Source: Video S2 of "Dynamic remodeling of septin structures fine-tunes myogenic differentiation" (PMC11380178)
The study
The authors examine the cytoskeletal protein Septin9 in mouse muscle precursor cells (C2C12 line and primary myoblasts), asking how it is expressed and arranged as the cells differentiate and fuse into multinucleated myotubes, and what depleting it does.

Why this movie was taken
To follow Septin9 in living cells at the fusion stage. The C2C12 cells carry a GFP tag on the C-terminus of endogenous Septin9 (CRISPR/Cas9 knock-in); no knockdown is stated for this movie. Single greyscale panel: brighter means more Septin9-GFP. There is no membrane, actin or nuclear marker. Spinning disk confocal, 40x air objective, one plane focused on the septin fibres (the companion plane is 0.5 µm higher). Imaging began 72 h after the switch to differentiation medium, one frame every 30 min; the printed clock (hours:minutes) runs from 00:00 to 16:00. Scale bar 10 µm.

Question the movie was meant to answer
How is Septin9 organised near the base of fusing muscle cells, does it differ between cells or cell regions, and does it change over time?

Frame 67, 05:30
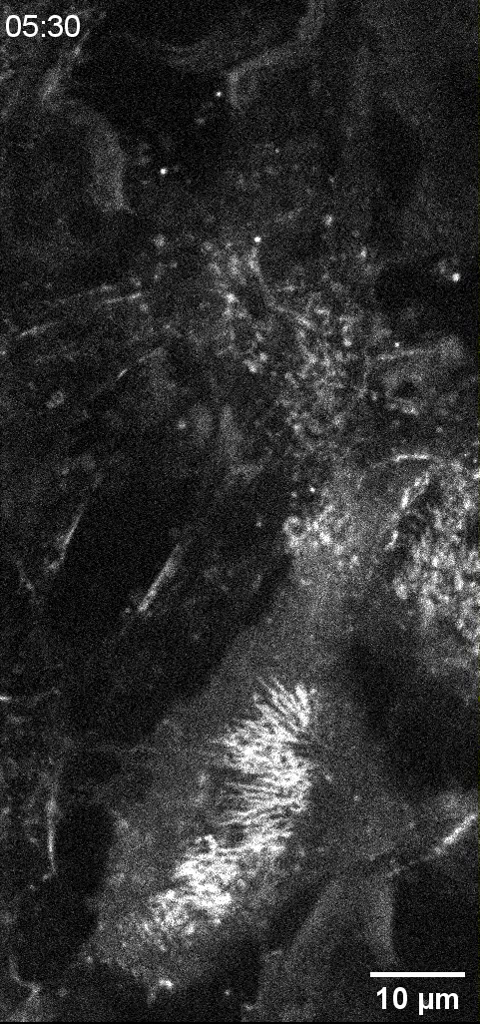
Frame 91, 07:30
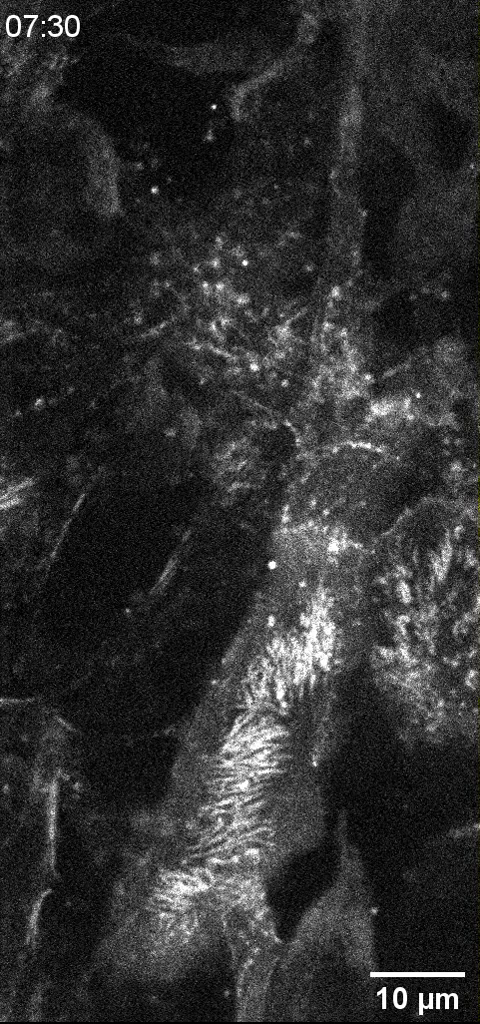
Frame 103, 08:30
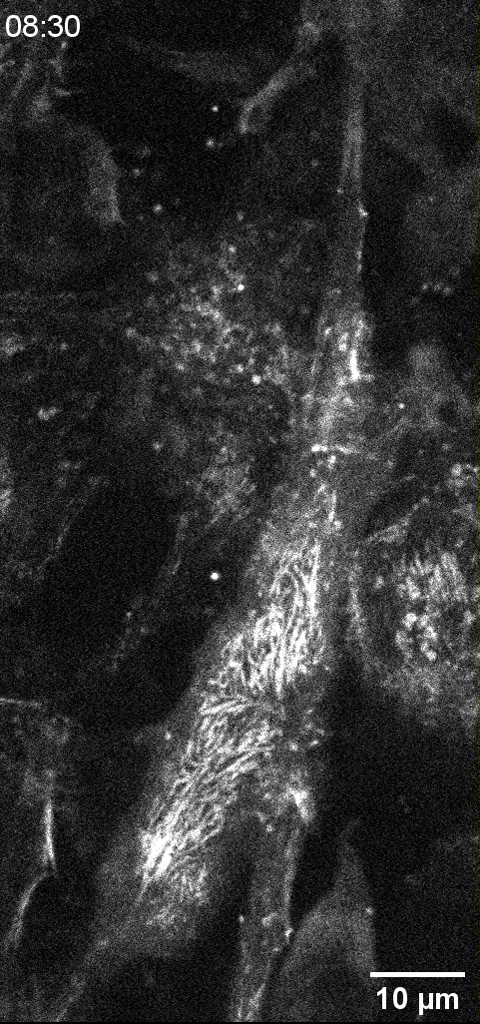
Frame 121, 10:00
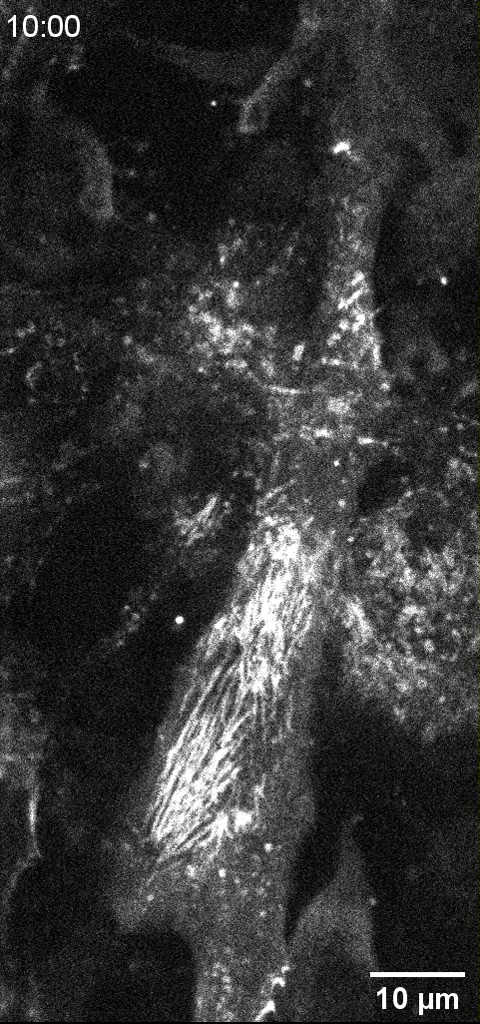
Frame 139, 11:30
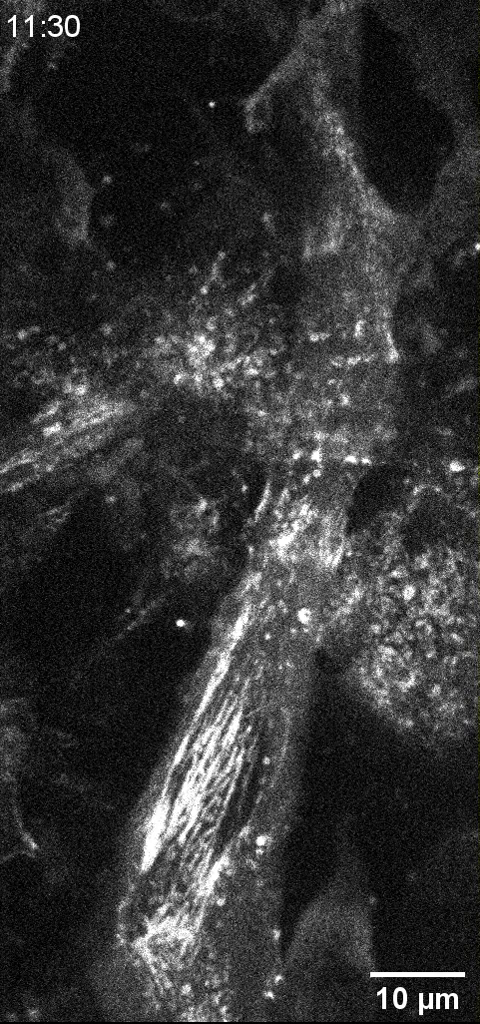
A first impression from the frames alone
A long-lived crosswise septin ladder turns lengthwise from both ends toward the middle, leaving a short-lived seam. Seen: ribs lie across the cell from 00:00 to about 07:00. The upper block is lengthwise by 07:30, the lowest ribs tilt by 08:00, a crosswise seam remains in the middle at 08:30, and the array is aligned by 09:00 to 09:30. The order is inherited for hours and then lost in about two, as a front from each end rather than everywhere at once. Inference: alignment spreads from the poles, perhaps as tension builds there during elongation, or by templating on filaments that are already lengthwise. The background predicts rearrangement but not an end-to-middle order.

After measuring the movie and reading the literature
Septin array turns lengthwise, ends before middle
In one of one fusing muscle cell filmed, a patch of septin filaments that had lain obliquely across the cell for hours became lengthwise between about 6.5 and 9 hours, with the two ends ahead of the middle in two half-hourly images; what drives this, and whether filaments turned or were rebuilt, is untested.

First, what cannot be tested. Only one fusing cell was filmed (n = 1 of 1), one image per half hour, with no actin, force or nuclear label. Cause, repeatability, and whether filaments turn or are rebuilt remain open.

A newly fused muscle cell must change from a compact shape to a long tube, and its basal septin filaments change with it. That change is real here. The body of the Septin9 array lay mostly 45-65 degrees off its long axis from 3 to 7 h and within about 14 degrees by 9-9.5 h.

The claimed order is partly there. Both ends are ahead of the middle in two images: the lengthwise fractions for top, middle and bottom are 0.64, 0.26 and 0.55 at 08:00, and 0.74, 0.53 and 0.82 at 08:30, with confidence intervals for the differences above zero. But at 07:30 the bottom was behind the middle, and one bin at 19 um breaks the order. So the bottom overtook the middle within one interval; a front travelling steadily upward is not shown.

Two features change the meaning. Much of the upper lengthwise block is new: that region held little coherent array before 6.5 h, and its fibres appear already at mostly 20-30 degrees. And the seam is not short-lived. A reversal of fibre tilt sits near 11-17 um, in the upper third, from about 3 h onward, and the two sides close towards the axis with opposite handedness, which speaks against one rigid turn with a nucleus.

I ran the missing shape test on the companion plane. Mid-cell width fell from 26-27 um at 6.0 h to 15-17 um at 7.5 h, at three thresholds, before the lower block turned. Width from the basal plane showed no clean trend, and the bottom could not be measured because a neighbour joined the outline. My best explanation, about 60%, is that the array follows local cell shape with regional rebuilding. This is inference from timing in one cell. The companion plane shows no lengthwise layer above; a focus effect below is not excluded.

The source paper says filaments 'mixed and reorganized' after fusion and prints crosswise, mixed and lengthwise insets in Figure 5. Figures 4, S5 and S6 show other, mostly fixed, cells; S6A has lengthwise septins beside lengthwise actin. Alignment of actin with elongated C2C12 myoblasts is known (PMC6820726). What is left as new is the order in space and the lasting pivot, in one cell.

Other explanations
(a) Alignment front moving in from the poles by tension or templating (first reader), about 15%. For: both ends ahead of the middle at 8.0 and 8.5 h. Against: bottom behind the middle at 7.5 h, the out-of-order 19 um bin, and the upper part being largely growth; no tension or actin readout.
(b) Two arrays (receiving and invading cell) that merge and align separately, about 15%. For: a second patch joins at 4.5-5.5 h and the paper says filaments mixed. Against: the sign change already lies within the receiving cell's own array at 3-4 h.
(c) Rigid turning with the nucleus, about 5%. For: a dark oval in the companion plane seems to shift and lengthen at 7.5-9.5 h (by eye, no marker). Against: the two sides close towards the axis with opposite handedness.
(d) A separate lengthwise layer coming into focus, about 5%. For: only two planes exist. Against: intermediate angles at 11 um over hours, and no lengthwise array 0.5 um above. A layer below or a focus shift cannot be excluded.

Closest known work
PMC11380178 (opened; source, nearest): same cell, states mixing and reorganization and prints both orientations; gives no spatial order.
PMC6820726 (opened at passages; nearest outside it): C2C12 actin filaments lie along the long axis on elongated micropatterns, with nuclear orientation following shape. Same alignment to cell shape; differs in being actin, by pattern shape rather than followed in time, and not after fusion of a septin array.
PMC10378681 (opened at passages): live Septin7 filaments rearrange in migrating C2C12 cells; no fusion-stage reorientation order in the passages read.
PMC9355566 (opened at passages): Septin7 filaments colocalize with actin in myoblasts and are needed for myotube differentiation; no reorientation there.
PMC13594122 (search listing only): myoblasts as an active nematic during fusion, at tissue scale.
Left as new: the order in space and the long-standing fan pivot, in one cell.

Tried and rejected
Array mask with its own principal axis leaked into neighbours, replaced by a fixed corridor. Profile cell widths were noisy, replaced by segmentation, itself unusable at 32 um (neighbour included) and cut by the window at the top. Drift by phase correlation unreliable, not used. Right-hand cell as a repeat: coherence 0.02-0.19, no usable orientation. Video S1 array: fibre angle stays about 131-152 deg in frames 5-26 (coherence 0.29-0.64), so the measure finds a stable array; later frames lose coherence and the mask merges with other cells. Bottom-first as a steady front: rejected, since the bottom was behind at 7.5 h. Searches listed no report of this order; titles and abstracts only.

